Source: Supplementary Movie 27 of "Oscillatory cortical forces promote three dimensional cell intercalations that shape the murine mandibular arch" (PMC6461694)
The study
The authors image live, intact mouse embryos at about E9.0 to E9.5 to ask how the mandibular part of the first branchial arch, a core of mesenchyme covered by a single-layered epithelium, acquires its shape. They compare wild-type embryos with mutants, including Wnt5a-/-, measuring cell movements, cortical forces and calcium.

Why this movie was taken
It belongs to a pair (Movies 27 and 28) cited for cytosolic calcium in the middle region of the arch in relation to Wnt5a. The full legend is not available; this one is probably the wild-type embryo and the next the Wnt5a-/- mutant, but the genotype is not certain. Green is most likely Fluo-8, a dye applied to the embryo that is brighter when cytosolic calcium is higher. Single panel, one confocal plane. Seven frames; the printed clock runs from 00:00:00 to 00:30:00 (read as h:min:s), so about 5 min apart. No scale bar.

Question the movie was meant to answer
How does the cytosolic calcium signal of individual arch cells behave over time?

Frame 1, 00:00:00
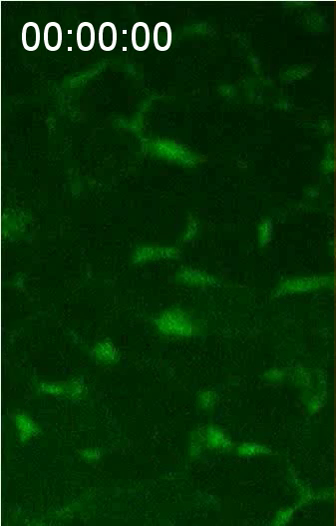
The mandibular arch at this stage is a core of mesenchymal cells under a one-cell-thick epithelium. The study's own membrane reconstructions (Movies 5 and 6) show these cells pressed closely against their neighbours, not scattered in open matrix. The bright profiles here are probably mesenchyme: many are spindle-shaped or triangular, and a few are thin and branched. In other systems, Wnt5a raises cytosolic calcium: in prostate cancer cells it roughly triples Fluo-4 signal in waves of up to 100 s (PMC2864254). Calcium can also enter through stretch-sensitive channels such as Piezo1, and it activates myosin light-chain kinase (PMC9136143), so it can tune contraction of the actomyosin cortex until pumps clear it. The experiment asks whether individual arch cells fluctuate in this way, as a possible link between Wnt5a and the cortical forces that let cells rearrange.

At the start, the profiles differ strongly: some carry bright Fluo-8, others are faint. Several thin ones curve around dark, rounded areas. In such a closely packed tissue these are most likely cells with little signal, so some bright shapes may be thin cytoplasm, or even dye held between cells, rather than whole cell bodies. The bright profiles form no continuous domain or wavefront, which favours cell-by-cell control over one tissue-wide calcium state. A single time point cannot separate high calcium from uneven dye uptake or position in the focal plane.

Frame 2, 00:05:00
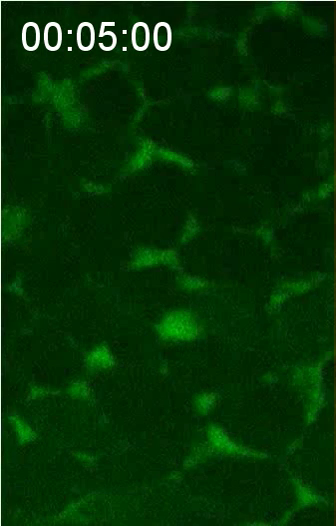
Individual mesenchymal cells change differently over these five minutes, on top of a small overall brightening: the brightest profiles and the background both gain a little. The large central cell gains most clearly, becoming larger and about a fifth brighter. A broad cell or pair of cells at the upper left, barely detectable before, now carries moderate Fluo-8 signal. Beside the bright upper spindle cell, now slimmer, a second bright body has appeared. Two lower-left cells go the other way, a small spindle fading by about a fifth and a brighter one by about a tenth. The shared part could be a shift of focus or a mild tissue-wide rise, but the opposite changes need a local cause.

Cell outlines change too: near the bottom, a cell body now tapers into a long process where two separate profiles lay before. The mesenchyme is therefore probably remodelling or shifting through the single confocal plane, so an appearing cell is not proof of a calcium rise. Calcium waves evoked by Wnt5a in cultured cells last up to about 100 s (PMC2864254), and events that short could pass unseen between these frames.

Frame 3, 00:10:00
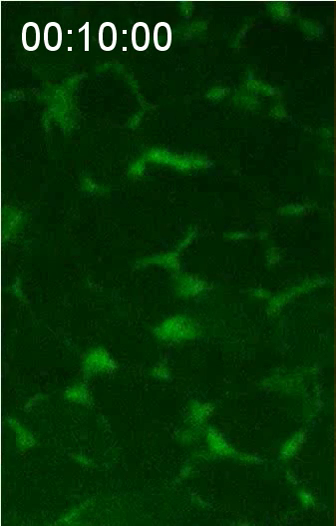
Neighbouring mesenchymal cells again change in opposite directions, so calcium control still looks cell by cell rather than arch-wide. On the lower right, a large elongated cell loses about half of its Fluo-8 signal, while a faint profile just below it becomes a bright, compact spindle, roughly three times brighter above background. The spindle brightens almost in place, which makes it the best candidate so far for a calcium rise, but it also grows in the plane. The fading neighbour changes outline as it dims, so either cell may partly have moved through the focal plane.

Other profiles change mainly in shape. Mid-arch, a thick cell body narrows into a branched profile that now meets the process above it, and the upper-left cell keeps several distinct processes. Protrusion and retraction of motile, actomyosin-driven mesenchyme could do this, but so could a slightly different slice through the same cells. The large central cell falls back to about its starting level yet has stayed bright for ten minutes, probably reflecting sustained calcium or heavy dye loading rather than one brief transient, although repeated spikes could be missed at this sampling.

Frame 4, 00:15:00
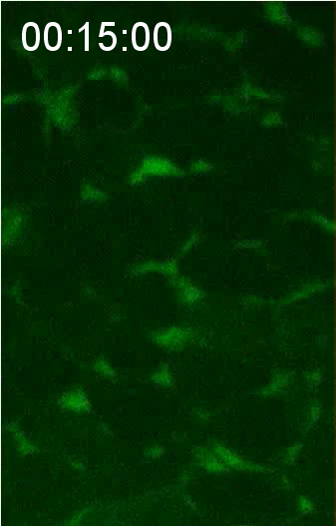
Most labelled mesenchymal profiles dim together in this interval: about half lose more than a fifth of their signal and very few gain. The large central cell flattens and falls by about a fifth, and the lower-right spindle that had just brightened drops by half and shrinks. The common shift of the tissue more than doubles at the same time, so a change in the plane through the arch is a likely cause of the shared dimming; a tissue-wide calcium fall or bleaching is not excluded. The spindle's rise and fall would fit a calcium elevation ended by pumping into the ER or out of the cell, but leaving the plane explains it equally well. A denser body now lies near its faded elongated neighbour, though it cannot be traced clearly to that cell.

Some cells escape the general fall, which argues that it is not simple bleaching alone. At the lower left, the upper cell of a pair shrinks and loses over 40% of its peak signal while its partner grows slightly and keeps its brightness. The upper spindle cell also stays as bright as before, although its long profile has broken into a thick body and a separate fragment, consistent with process remodelling or tilting out of plane.

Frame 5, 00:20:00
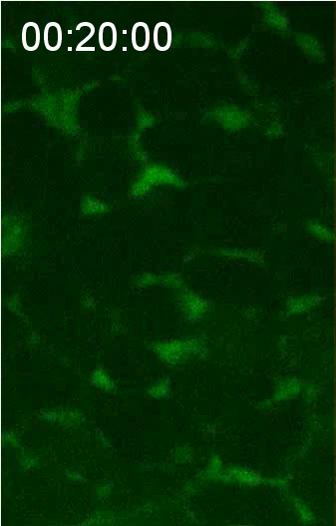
The pair of mesenchymal cells at the lower left reverses: the lower cell, bright and compact five minutes ago, is now a faint, flattened streak with less than half its peak signal, while its upper partner recovers by about 40%. The lower cell's fall would fit the end of a calcium elevation lasting minutes. A small cell beside the pair keeps much the same size and signal, so neither bleaching nor a uniform focus change explains the loss, though this cell's changed outline means it may have left the plane on its own. A small triangular cell below and to the side of the upper spindle cell has brightened stepwise since five minutes and does so again while holding its place, which makes a slow calcium rise possible; it has also grown in the plane.

Several other cells change outline. Above the upper spindle cell, a body with a thin process again reaches almost to it, restoring a link like that of the first five minutes, beside the same dark, rounded space. Toward the upper right, a thin branched profile becomes a compact body, and near the right edge a long process gives way to a short, thick one. Retraction, or cell bodies moving into the plane, could produce both changes. The common shift of the tissue is larger than before, which makes calcium harder to separate from movement.

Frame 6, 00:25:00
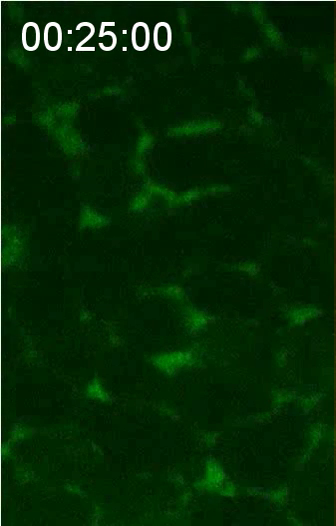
The mesenchymal cells mostly change shape in this interval, while the whole field becomes slightly dimmer, background included, as bleaching, dye loss or deeper focus would do. The upper spindle cell goes from a thick, bright arch to a thin, bent profile with a long process, while the cell above it thickens and now seems to touch it. Nearby, a compact body gives way to a narrow rod, either the same cell flattening or a different part of the tissue entering the plane. The dark space between these cells persists, so they probably border cells with little signal.

The upper spindle cell's Fluo-8 signal drops by about 40% as it thins, far more than the field. Calcium may have fallen, but a thinner slice of cytoplasm would also look dimmer.

Near the bottom, an elongated cell becomes a compact, slightly brighter body with a separate fragment, suggesting retraction or tilting. A small lower-left cell that came up between five and fifteen minutes and then held steady nearly disappears: a rise, plateau and fall over about twenty minutes in one place, by calcium or by passage through the plane. Its triangular neighbour and the large central cell stay bright, so local changes are added to the slow general dimming. Continued tissue shift keeps calcium and movement entangled.

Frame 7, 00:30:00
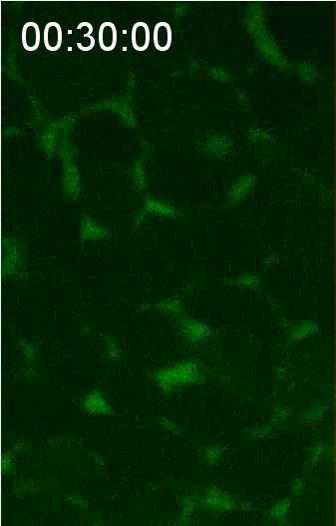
The mesenchymal cells end the half hour still changing one by one, with no shared calcium rise, while the field continues its slow dimming. Near the bottom, the cell that was compact and bright becomes flatter and loses about 30% of its signal, while the faint small cell just above it brightens by about half. Those opposite changes could be calcium falling in one cell and rising in the other, but both outlines change as well, and continued tissue shift may have moved different parts of the cells into the plane.

Outlines change most in the upper region. The upper spindle cell loses its long process, and the narrow rod above it is replaced by a faint body and a short oblique one. The thin arc beside the upper-left cell thickens into a branched body, closing most of the outline of a dark, rounded space that has been present since the start. That lasting, cell-sized shape is more like a cell with little signal than a gap opening now.

The large central cell and the triangular cell at lower left stay bright, so much of the cell-to-cell difference is long-lived, through sustained calcium or dye loading. At five-minute sampling, the movie shows local signal changes but cannot establish discrete calcium transients or Wnt5a's role.

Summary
The mandibular arch core is mesenchyme, and the study's own membrane reconstructions (Movies 5 and 6) show its cells closely packed. The spindle-shaped, triangular and branched profiles labelled here probably belong to it. In other systems, Wnt5a can raise cytosolic calcium (PMC2864254), calcium can also enter through channels such as Piezo1, and it activates myosin light-chain kinase (PMC9136143); pumps then lower it again. Such a cycle could tune the cortical forces that move arch cells.

Fluo-8 signal differed strongly between cells from the start. The field brightened slightly by 5 min, then dimmed, most sharply from 10 to 15 min when most profiles fell together, and slowly from 20 to 30 min. Local changes were added to this. By 10 min a lower-right spindle cell had brightened about threefold while its elongated neighbour faded; by 15 min the spindle had lost half its signal. A lower-left cell was bright at 10 and 15 min and a faint streak at 20 min. The large central cell was brightest at 5 min, dipped at 15 min and stayed among the brightest throughout. Outlines changed continually: the upper spindle cell was a thick body at 15 min, thin with a long process at 25 min, and short at 30 min. Most profiles also shifted together, faster after 10 min, through tissue movement or sample drift.

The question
The movie answers the question partly. Individual cells behave differently: some profiles brighten and dim over 5 to 20 min while neighbours do the opposite or hold steady. The best evidence is the lower-right spindle cell at 5, 10 and 15 min, the lower-left pair at 10, 15 and 20 min, and a small lower-left cell that rises from 5 to 15 min, holds at 20 min and falls at 25 min. The large central cell, followed from 0 to 30 min, shows that some signals persist.

These are fluorescence changes, not proven calcium transients. Outlines changed along with brightness in a single plane without a reference dye, the shared dimming needs a field-wide cause such as focus, bleaching or dye loss, and five-minute sampling would miss brief spikes. The companion Movie 28 also dims after 10 min. From then on about a third of its profiles change by more than a fifth per interval, against about 60% here, but it also shifts less. With one embryo each and uncertain genotypes, Wnt5a's role remains untested.

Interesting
1. A minority of profiles is persistently bright. The large central cell and the triangular lower-left cell, which dipped only at 15 min, could have sustained high calcium, load more dye, or be a distinct cell type. The persistence is clear; its cause is not. A ratiometric genetic calcium sensor, followed by staining for neural crest, mesodermal and endothelial markers, would separate these.

2. Bright profiles border dark, rounded spaces from the first frame to the last, and more completely in Movie 28. In a closely packed tissue the spaces are probably cells with little signal, so the bright shapes may be thin cytoplasm, processes or dye held between cells; a vessel lumen is also possible. I am fairly sure of the arrangement but unsure of the contents. A membrane reporter, endothelial staining and z-stacks would identify them.

3. Signal sometimes follows shape: the upper spindle cell is bright when thick at 15 min and about 45% dimmer when thin at 25 min. Calcium might drive contraction, but thicker cytoplasm alone would look brighter. Confidence in a causal link is low. Fast volumetric imaging with a volume marker, plus calcium chelation or uncaging, would test it.

